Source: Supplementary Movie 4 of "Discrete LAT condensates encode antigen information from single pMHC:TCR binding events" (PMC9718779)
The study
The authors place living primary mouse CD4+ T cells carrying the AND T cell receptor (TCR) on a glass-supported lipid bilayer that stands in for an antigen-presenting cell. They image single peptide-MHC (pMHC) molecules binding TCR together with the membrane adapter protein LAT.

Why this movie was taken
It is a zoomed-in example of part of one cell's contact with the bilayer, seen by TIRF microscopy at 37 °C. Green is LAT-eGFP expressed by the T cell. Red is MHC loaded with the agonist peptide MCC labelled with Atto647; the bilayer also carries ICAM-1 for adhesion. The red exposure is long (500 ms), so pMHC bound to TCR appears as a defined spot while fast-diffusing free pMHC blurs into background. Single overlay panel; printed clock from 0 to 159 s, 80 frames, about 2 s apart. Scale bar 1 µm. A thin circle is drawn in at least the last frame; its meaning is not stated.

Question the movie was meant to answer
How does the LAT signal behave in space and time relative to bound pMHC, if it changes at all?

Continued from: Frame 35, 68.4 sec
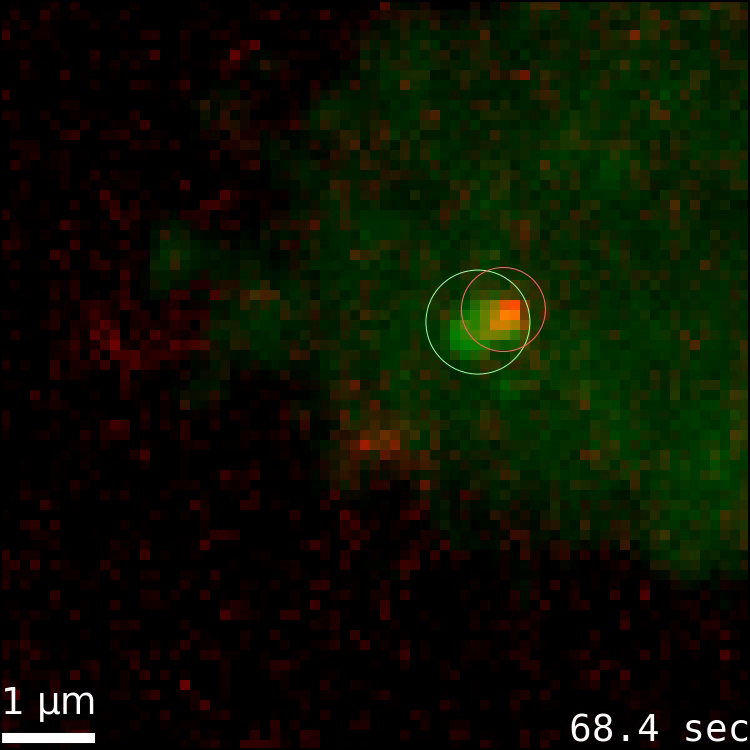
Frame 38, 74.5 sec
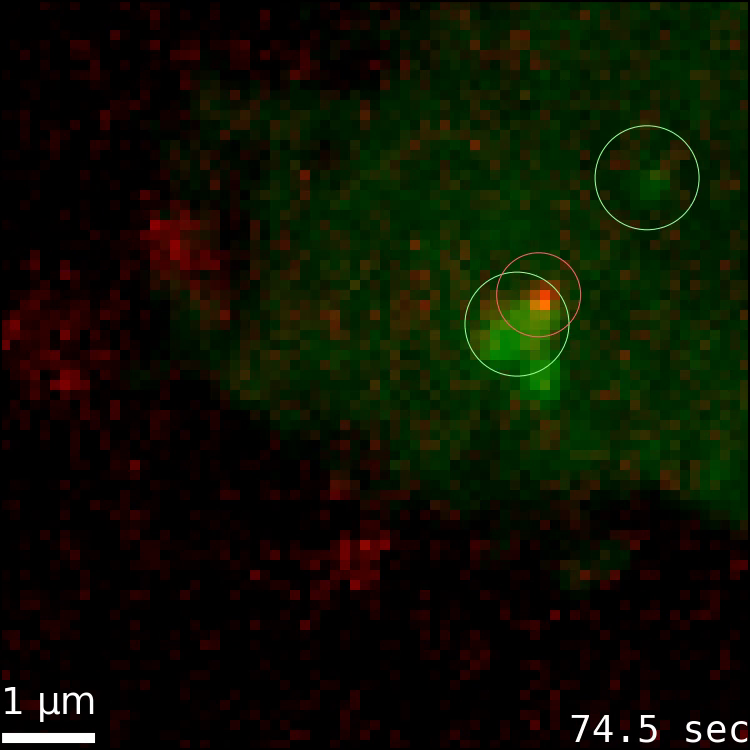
The T cell now has a second LAT spot close to the first, with no pMHC spot of its own. A faint LAT speck, already detectable at 68 s about 0.8 µm from the main cluster, brightens and moves inward in parallel, nearly touching the cluster by 74 s. It could be a LAT assembly, perhaps nucleated by an unlabelled or dark-dye ligand, or a LAT-bearing vesicle near the membrane. A still weaker LAT speck appears deeper in the contact at 72 s and remains at 74 s, again without visible pMHC. LAT brightening alone therefore does not prove that ligand is bound beneath it.

The engaged TCR has held its pMHC for at least 62 s. It drifts about 0.4 µm inward at roughly 0.07 µm/s, and the main LAT cluster keeps pace, still bright after 26 s, with the gap now nearer 0.4 µm. Around them the upper flank advances over a micrometre, while the lower margin extends and then pulls back, leaving a faint scrap of membrane. Hazy pMHC on bare bilayer is free ligand.

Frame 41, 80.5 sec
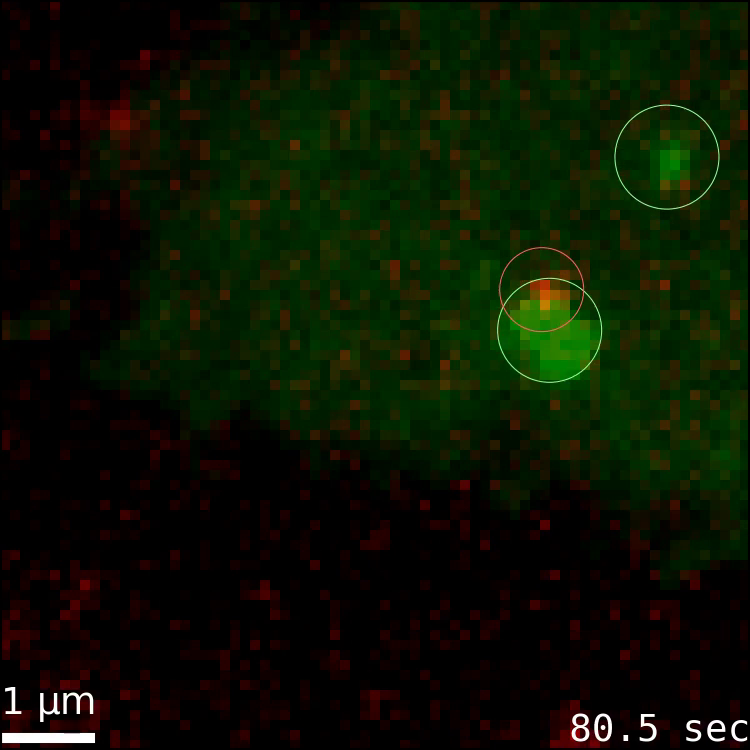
The T cell's two neighbouring LAT bodies have come together into one broader cluster beside the engaged receptor. They remain partly distinct at 76–78 s but can no longer be clearly separated by 80 s, when the combined patch covers about 0.75 µm². LAT assemblies could coalesce through their shared crosslinkers, though closely packed bodies would look the same, especially as their cores now exceed the display range.

The TCR has held its pMHC for at least 68 s but has almost stopped moving, while the combined LAT slides about 0.3 µm inward past it. LAT therefore no longer trails behind the receptor but lies beside it, centred about 0.45 µm toward the nearest margin. Some of this change comes from the second body joining. The pMHC spot weakens at 80 s; as it recovered from a similar dip, unbinding is not yet established.

The deeper LAT speck brightens sharply by 80 s and drifts inward about 0.3 µm over 6 s, so inward transport continues there while the receptor stalls, probably through local restraint. Faint pMHC signal beside it is not convincing binding. The contact also pushes its outer lobe forward by about a micrometre, filling a pocket without producing LAT spots.

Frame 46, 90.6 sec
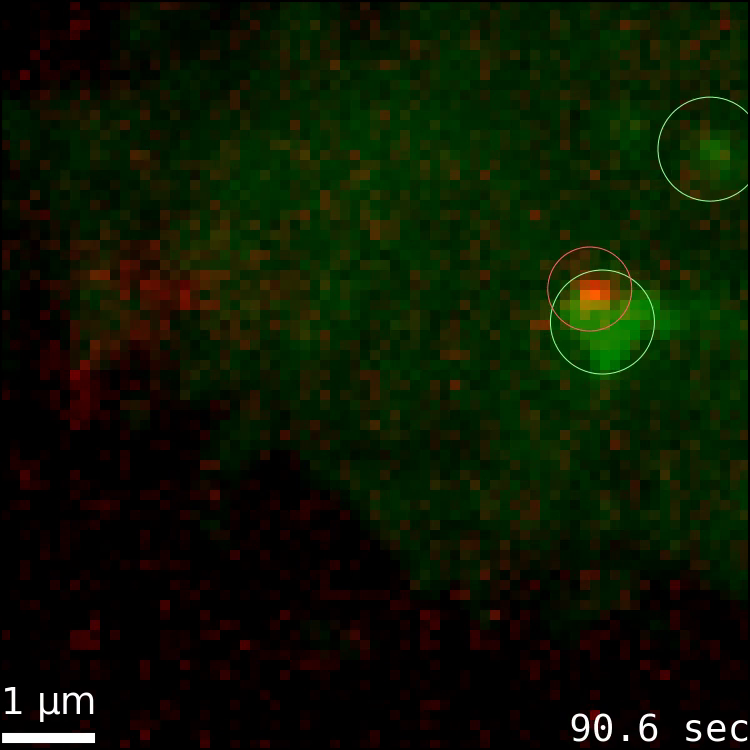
The T cell's receptor has resumed its inward drift and still holds its ligand, now for at least 78 s. The pMHC spot is bright again at 82 s, so its dip at 80 s was not unbinding. After creeping at first, the complex moves about 0.5 µm deeper into the contact by 90 s, close to its earlier 0.06 µm/s, so whatever restrained it was temporary.

The merged LAT cluster moves slightly further, about 0.7 µm, still bright some 42 s after it began. It keeps its full size, about 0.7 µm², but becomes more lobed, and a LAT extension grows on its inward side from about 86 s. Its centre stays about 0.4 µm from the pMHC but has swung from beside the receptor to partly ahead of it. This reshaping suits several LAT assemblies loosely joined to each other and to the TCR; the extension could be new recruitment or rearrangement. The separate deeper LAT speck also drifts about 0.5 µm inward, consistent with shared actin flow, but fades, perhaps dispersing or leaving the TIRF layer.

The lower margin near the receptor advances over a micrometre, while the far flank extends and then partly retracts. Neither forms LAT spots. The diffuse pMHC at that far flank is probably mobile ligand.

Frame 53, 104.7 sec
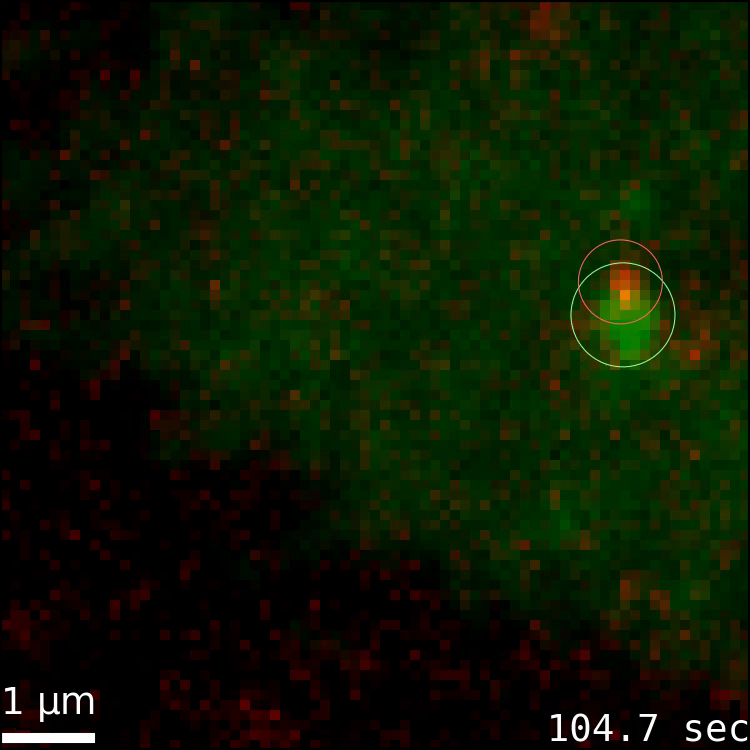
The T cell's engaged receptor has slowed again while its LAT assembly begins to shrink. The pMHC, now bound for at least 92 s, moves only about 0.3 µm inward over 14 s, less than half its usual drift, so its actin coupling is probably weaker or intermittent. LAT stays within about 0.3–0.45 µm but its centre shifts only half as far, partly because it loses its inward extension by about 96 s. From about 95 s the cluster contracts steadily, its bright area falling from about 0.7 to 0.4 µm² by 105 s, some 56 s after onset. Surrounding LAT keeps its brightness, so loss of crosslinks or phosphorylation at the margins of the assembly is likelier than bleaching; its core still exceeds the display range, so the core's own trend is hidden. pMHC dims and recovers at 92–94 s; its dimming at 102–105 s therefore does not yet indicate release.

The deeper LAT speck is still present at 94 s before leaving view, so its earlier fading was not dispersal. A weak LAT speck about 0.9 µm from the receptor at 102–105 s has no visible pMHC.

The lower flank sends out thin, patchy membrane at 92–94 s, then fills in behind it, advancing about a micrometre without forming a comparable cluster.

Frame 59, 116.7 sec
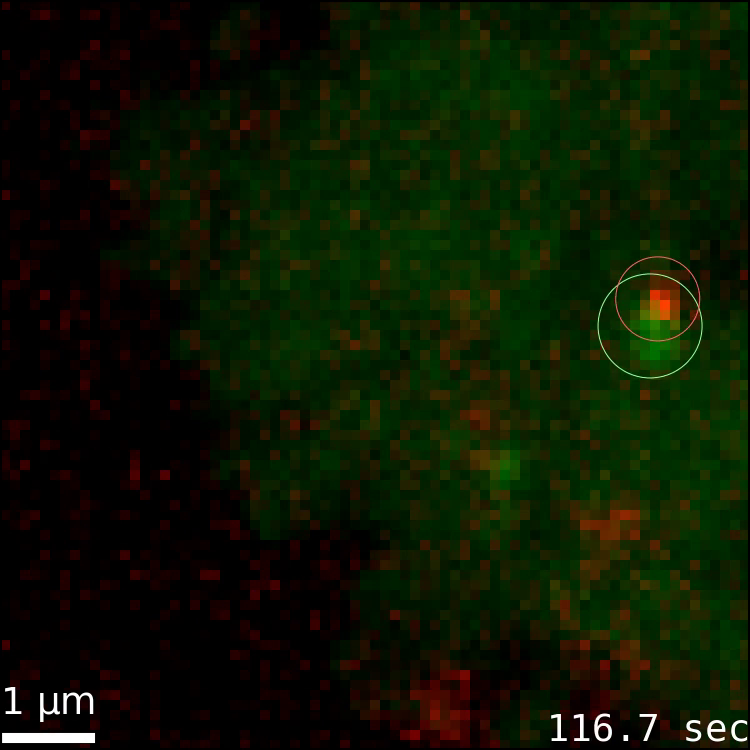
The T cell's LAT assembly keeps shrinking even though its TCR still holds ligand. The pMHC spot is bright again at 106 s, so its dimming at 102–105 s was not unbinding, and the bond is at least 104 s old. The LAT cluster's bright area falls by more than half, from about 0.4 to 0.2 µm², and by 116 s, some 68 s after onset, even its core has dimmed. LAT dephosphorylation, loss of crosslinkers, or cluster internalisation could explain this, so continued binding may not guarantee sustained LAT clustering. Surrounding LAT is unchanged, which argues against bleaching; slight local membrane lift remains possible.

The receptor barely moves until about 110 s, then resumes inward drift near 0.06 µm/s. LAT drifts with it about 0.35 µm away, lying to one side rather than behind it. The weak nearby LAT speck closes to about 0.7 µm and fades. Another emerges about 2.4 µm away and persists through 116 s, without a convincing pMHC spot.

The contact's outer flank retracts by over a micrometre while its lower flank protrudes. Hazy pMHC there remains transient, like free ligand.

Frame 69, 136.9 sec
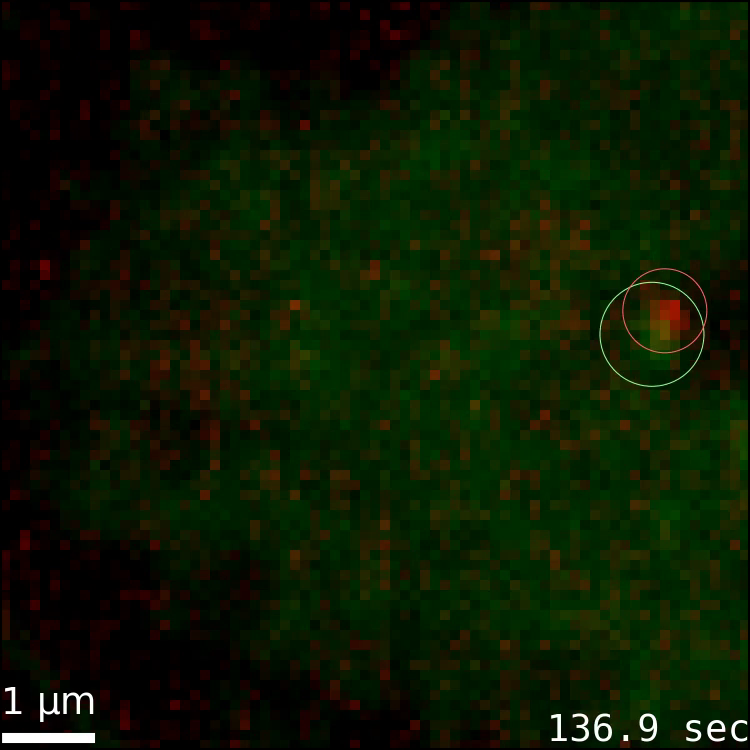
The T cell's LAT assembly is fading while its receptor still holds the same pMHC, now for at least 124 s. The decline is nearly continuous: LAT falls further by 121–123 s, is clearly weaker by 127 s, and apart from a slight rise at 133 s sinks to a faint remnant beside the receptor at 137 s, almost 90 s after onset. Dephosphorylation or loss of crosslinkers probably outpaces new assembly. Surrounding LAT dims by less than a tenth, so uniform bleaching is unlikely, but a dark pocket beside the receptor makes local membrane lift plausible.

The complex moves inward about 0.3 µm by 127 s, then slips back most of that way, as loosened actin coupling or whole-contact movement would allow. A separate LAT spot about 1.2 µm away, without a clear pMHC spot, peaks near 127 s and is lost from view by 133 s. The earlier speck 2.4 µm away fades by 123 s.

The outer flank first retracts, then spreads by roughly 2 µm without forming LAT clusters, while the upper flank withdraws.

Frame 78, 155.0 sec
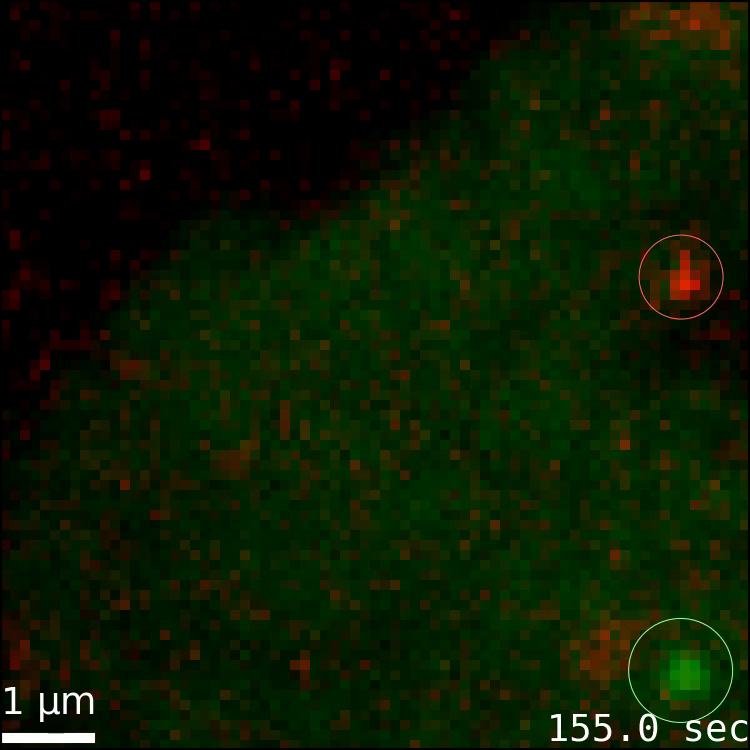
The T cell has let its LAT cluster dissolve while the TCR still holds the same pMHC. The remnant beside the receptor weakens through 141–143 s and is indistinguishable from surrounding LAT by about 145 s. The visible response therefore began about 36 s after capture and lasted roughly 95 s, whereas binding has now persisted for at least 142 s. One engaged receptor apparently does not sustain a cluster indefinitely. Dephosphorylation or negative feedback on upstream kinases could end it, although the neighbouring poorly apposed pocket leaves membrane lift as a contributor.

The cell can still cluster LAT elsewhere. A new spot emerges by 149 s about 4 µm away and brightens by 155 s, making global exhaustion or eGFP bleaching unlikely causes of the loss. It has no sharp pMHC beneath it; the nearby haze fits mobile ligand, so its trigger is unknown.

The receptor moves only about 0.4 µm in 18 s. The upper flank withdraws by 1–2 µm while the lower flank spreads over bare bilayer, so remodelling continues without the cluster.

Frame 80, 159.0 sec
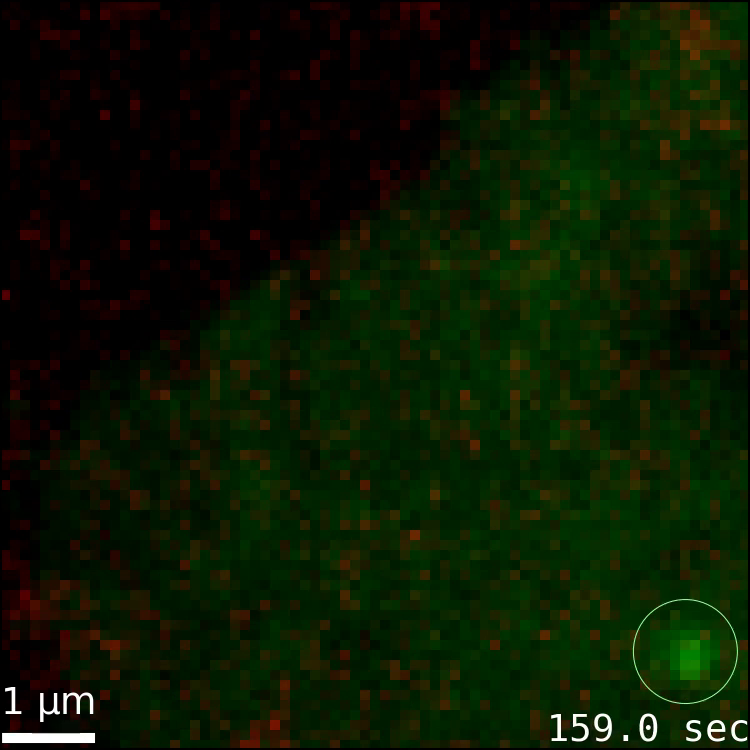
The T cell's receptor has probably released its agonist pMHC, or the dye has bleached. The spot, sharp at 155 s, is absent at 157 and 159 s, vanishing in a single step as one labelled ligand would. Earlier dips were dimmings that recovered, but two frames cannot exclude a dark dye. The site still carries LAT-bearing membrane, but it borders the poorly apposed pocket and its LAT falls to about two-thirds of the nearby level by 159 s, so a partial lift that strained the bond is possible. The ligand stayed visible for about 143 s, a long-lived event, since this TCR holds the MCC ligand for about a minute on average in comparable experiments (PMC3701909). LAT clustering lagged capture by about 36 s and dissolved about 10 s before the pMHC signal ended, so ligand loss did not end that cluster.

The distant LAT spot remains bright and moves about 0.2 µm, still without a sharp pMHC. The haze beside it shifts away by over 1 µm and then vanishes, so it was mobile ligand and this cluster's trigger stays unknown. The upper margin meanwhile withdraws by up to about 1 µm, and the lower flank stops spreading and pulls back slightly.

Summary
A T cell turns a single TCR–pMHC bond into a local LAT assembly. From other work, Lck and ZAP-70 phosphorylate LAT, and Grb2, SOS and PLCγ1 crosslink it. Here a receptor probably captured pMHC at about 12 s and drifted inward at about 0.06 µm/s, a speed that suits actin flow, while LAT around it stayed diffuse. The cell edge retracted and by 44–46 s appeared to drag the complex. From about 48 s LAT gathered at the receptor and became a bright cluster by 56 s. The cluster then travelled with the receptor, offset by 0.3–0.5 µm, and merged with a second LAT body by about 80 s, when it covered about 0.75 µm². It held that size until about 93 s, then shrank almost steadily, to about 0.2 µm² by 117 s, and faded into the background by about 145 s, while surrounding LAT dimmed little. The pMHC spot lasted until 155 s and was gone in one step at 157 s, through release or bleaching. The contact kept protruding and retracting throughout, with no comparable LAT cluster along its new margins. In the whole-cell movie of this same cell (Supplementary Movie 5), the contact as a whole shifts the opposite way from about 74 to 90 s while the receptor keeps moving inward, which favours actin flow over whole-contact movement. A separate LAT cluster formed elsewhere by 149 s.

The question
LAT does change: it condenses locally after a long delay, then disperses. The spot at 40.3 s is bound pMHC without a LAT cluster, about 28 s after capture. LAT begins to rise at 48 s, a lag of about 36 s, in line with delays averaging tens of seconds in other work (PMC13643308); 62.4 and 90.6 s show a bright cluster beside the same pMHC. It lasts roughly 95 s, starts shrinking about 45 s after onset, and is lost about 10 s before the pMHC signal ends, so its lifetime is not simply the bond's. The movie answers clearly for this one event. It answers only partly in general, because one binding gives no distribution of delays, LAT-eGFP does not report phosphorylation, the cluster's core exceeds the display range from about 56 to 115 s so its true peak is hidden, and other LAT spots appeared without visible pMHC.

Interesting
1. The LAT assembly is not fixed to its receptor. LAT lies behind the moving pMHC at 62.4 s, beside it at 80.5 s and partly ahead of it at 90.6 s, so "trailing" holds only at first. Other pMHC–LAT pairs in the same cell show no consistent offset, which argues against a registration error. In other T cells, LAT-containing domains sit adjacent to TCR–ZAP-70 domains rather than on them (PMC6336795). Loose coupling is likely (moderate confidence). Test: simultaneous two-colour imaging with fiducials, a TCR label, and actin inhibition.

2. LAT began rising within seconds of the edge apparently dragging the receptor at about 0.3 µm/s, and while the edge was still retracting. Load on the bond might have helped trigger it, but a stochastic delay fits equally well (low confidence). Test: align many events to drag onset, use tension probes, and inhibit myosin.

3. LAT spots formed without visible pMHC (68–94 s, 102–133 s, 149–159 s), and one merged with the main cluster. They could be vesicles, responses to dark ligand, or assemblies that outlived their ligand. The spots are fairly certain, their origin is not. Test: ligand-free bilayers, a vesicle marker, and Grb2 or phospho-LAT reporters.

